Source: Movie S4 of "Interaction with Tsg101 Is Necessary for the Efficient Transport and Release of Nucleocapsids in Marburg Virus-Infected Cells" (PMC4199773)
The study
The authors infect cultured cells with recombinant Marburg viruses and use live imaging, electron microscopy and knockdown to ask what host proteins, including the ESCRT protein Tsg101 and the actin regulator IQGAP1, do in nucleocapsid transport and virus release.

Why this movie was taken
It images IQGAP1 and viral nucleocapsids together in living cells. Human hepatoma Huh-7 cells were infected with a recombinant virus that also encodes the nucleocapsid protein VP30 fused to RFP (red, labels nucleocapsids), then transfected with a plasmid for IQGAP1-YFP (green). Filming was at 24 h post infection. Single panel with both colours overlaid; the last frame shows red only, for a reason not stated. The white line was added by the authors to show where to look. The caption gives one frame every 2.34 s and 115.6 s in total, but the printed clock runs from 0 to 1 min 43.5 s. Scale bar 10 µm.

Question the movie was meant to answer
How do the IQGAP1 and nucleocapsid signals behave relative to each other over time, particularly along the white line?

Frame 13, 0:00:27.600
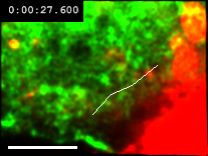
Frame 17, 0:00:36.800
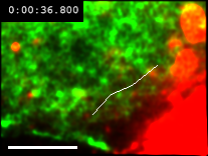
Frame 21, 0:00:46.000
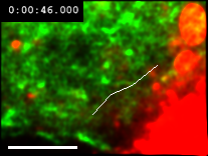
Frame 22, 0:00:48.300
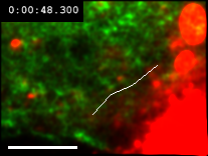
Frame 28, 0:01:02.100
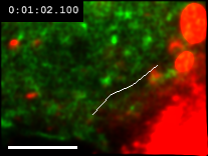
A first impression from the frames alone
Recurrent IQGAP1 episodes at one inclusion-facing site, before and after the recorded launch. Seen: mixed IQGAP1 and VP30 signal appears repeatedly in nearly the same zone: a bright point on the inclusion edge at 25.3 s, patches in the gap at 32.2 s, an elongated streak at about 43.7-48.3 s, the strong episode at 52.9-64.4 s, and a patch again at 1:22.8-1:25.1, after the nucleocapsid has gone. Between episodes, for instance at 41.4 s, it is weak. The notes treat the 52.9 s episode as a single event. Inference: this may be a local hotspot that repeatedly attempts actin assembly or nucleocapsid release, with only some attempts giving a visible run. Inclusion glow overlapping ordinary IQGAP1 turnover could also produce mixed signal here.

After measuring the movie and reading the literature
One IQGAP1 burst beside inclusion, repeats unproven
A host actin-regulating protein brightens strongly once beside a viral inclusion as a virus core moves off, but most of the claimed repeats are no bigger than fluctuations elsewhere in the same cell, and flares as bright as the strong one also occur away from the virus.

Marburg nucleocapsids leave inclusions and travel by actin. The first reader proposed that one inclusion-facing site flares with IQGAP1 repeatedly, perhaps attempting several launches.

The tests that would establish a launch hotspot are missing: no actin marker, no other IQGAP1 movie, one marked run. The tests that could be run went mostly against recurrence. Of five listed episodes, one clearly exceeds controls in its own frames. At 25.3, 32.2, 39.1, 43.7-48.3 and 82.8-85.1 s the zone's brightest spot is only 1.5-2.3 times the cytoplasmic median, and 26-93% of control zones are as bright in the same frame. Small excursions are commoner than in average zones (4 against 1.3), but equally dim zones average 2.7 and 23% reach 4; the count also drops with zone shifts. Spots at 25.3 and 39.1 s do stand out locally.

The strong episode is real. From 50.6 to 64.4 s green at one edge of the lower inclusion rises to about five times the cytoplasmic median; 0 of 175 zones matches it in frames 25-27, and no sector of the upper inclusion exceeds 3.0 in any frame. It stretches toward the marked path as VP30 spots appear along it. But four events of similar brightness occur elsewhere in the cell, none with a strong VP30 spot within 8 px. Its link to the departure is therefore one coincidence in place and time, consistent with the comet tail the authors report and with Fig 10, which draws IQGAP1 where a nucleocapsid leaves an inclusion.

The movie also misleads. Green brightness jumps at frames 9, 22 and 36: early episodes lie in the bright block and the late patch starts at a jump. Red jumps come one frame later, three of three, and the last frame lacks green, so the colours may be misaligned by up to 2.3 s; image content did not confirm this. Bleed-through into green is excluded.

One lead survives. At 39.1 s a VP30 body sits at the site; a frame later a similar body lies about 3 µm away, and at 43.7-48.3 s a streak joins the two positions. It was picked by eye, nearby angles score as high, the line was already bright before the move, and it is one example.

The nearest papers opened report IQGAP contrails on moving nucleocapsids, with actin tails forming without IQGAPs, and pulsing actin tails on Ebola nucleocapsid-like structures. The confirmed part belongs to the source paper; the recurrent-hotspot reading is not supported.

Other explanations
(a) Same site with two VP30-associated episodes, about 12%. For: at f18 a VP30 body at (166,73) has a green spot at (169,71); at f19 a similar body is at (154,87), and site red falls 229 to 123 while the new place rises 86 to 230. A green streak along that line at f20-22 has contrast 1.39, 1.66, 1.51 (random-line 95th percentile 1.30; 1.5, 0, 0.3% of random lines). Against: chosen after looking; neighbouring angles score as high or higher at f20 and f22; the same line scores 1.44-1.59 at f17-18, before the move; only 1.27 (7.4%) at f19, just after it; the jump is untracked; the body stalls and fades; n = 1.
(b) Recurrent hotspot with failed attempts, about 5%. For: 4 small excursions against mean 1.31 (3.5%). Against: lost with brightness-matched zones, some shifts and a lower threshold; no VP30 departure shown at f12, f15 or f38.
(c) Strong burst is ordinary IQGAP1 turnover or a passing vesicle that happened to coincide, about 18%. For: 4 similarly bright events away from strong VP30 spots. Against: this one sits on the inclusion edge and extends into the tail of the run.
(d) Bleed-through: excluded for green. Red haze can explain why ordinary green looks 'mixed'.

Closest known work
Nearest: PMC4199773 (source, opened): same movie; IQGAP1 comet tail and inclusion recruitment reported; burst timing and recurrence not found.
PMC12886712 (opened, passages): IQGAP1-3 contrails at the rear of moving MARV nucleocapsids and IQGAPs in inclusions; actin tails still form in triple-knockout cells, against IQGAP1 being required to start tails. No recurrent bursts at an inclusion site in the passages read.
PMC7407605 (opened, passages): pulsative actin tails on moving EBOV nucleocapsid-like structures; differs: on the travelling particle, LifeAct, EBOV.
PMC9333320 (opened, passages): review of comet tails and IQGAP1. PMC12428937 (opened, passages): cell-to-cell transport. PMC3469565 (abstract only): actin on Chlamydia inclusions, no flashing.
Left as new: only the unproven possibility of a second, weaker episode at the same site.

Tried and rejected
Needed tests that could not be run: actin/Arp2/3 reporter (none), repeat on other IQGAP1 movies (none), burst-before-departure statistics (1 marked run, channel order uncertain). Tests that came out against recurrence: same-frame ranks, dim-matched counts and threshold change, cell-wide search. Lamp flicker without steps, jitter and paired-spot motion gave no usable channel timing; content correlation peaked at red lag -1 to 0, opposite in sign to the steps, and may reflect true trailing of IQGAP1. S3 has one step with green a frame before red (f46/47) and one simultaneous (f189); S2 channels change together, so a general export fault is not shown. The top excursions in a check from dim zones (max/cytoplasm 0.5-0.9) show that ratio measures inflate at dim margins.

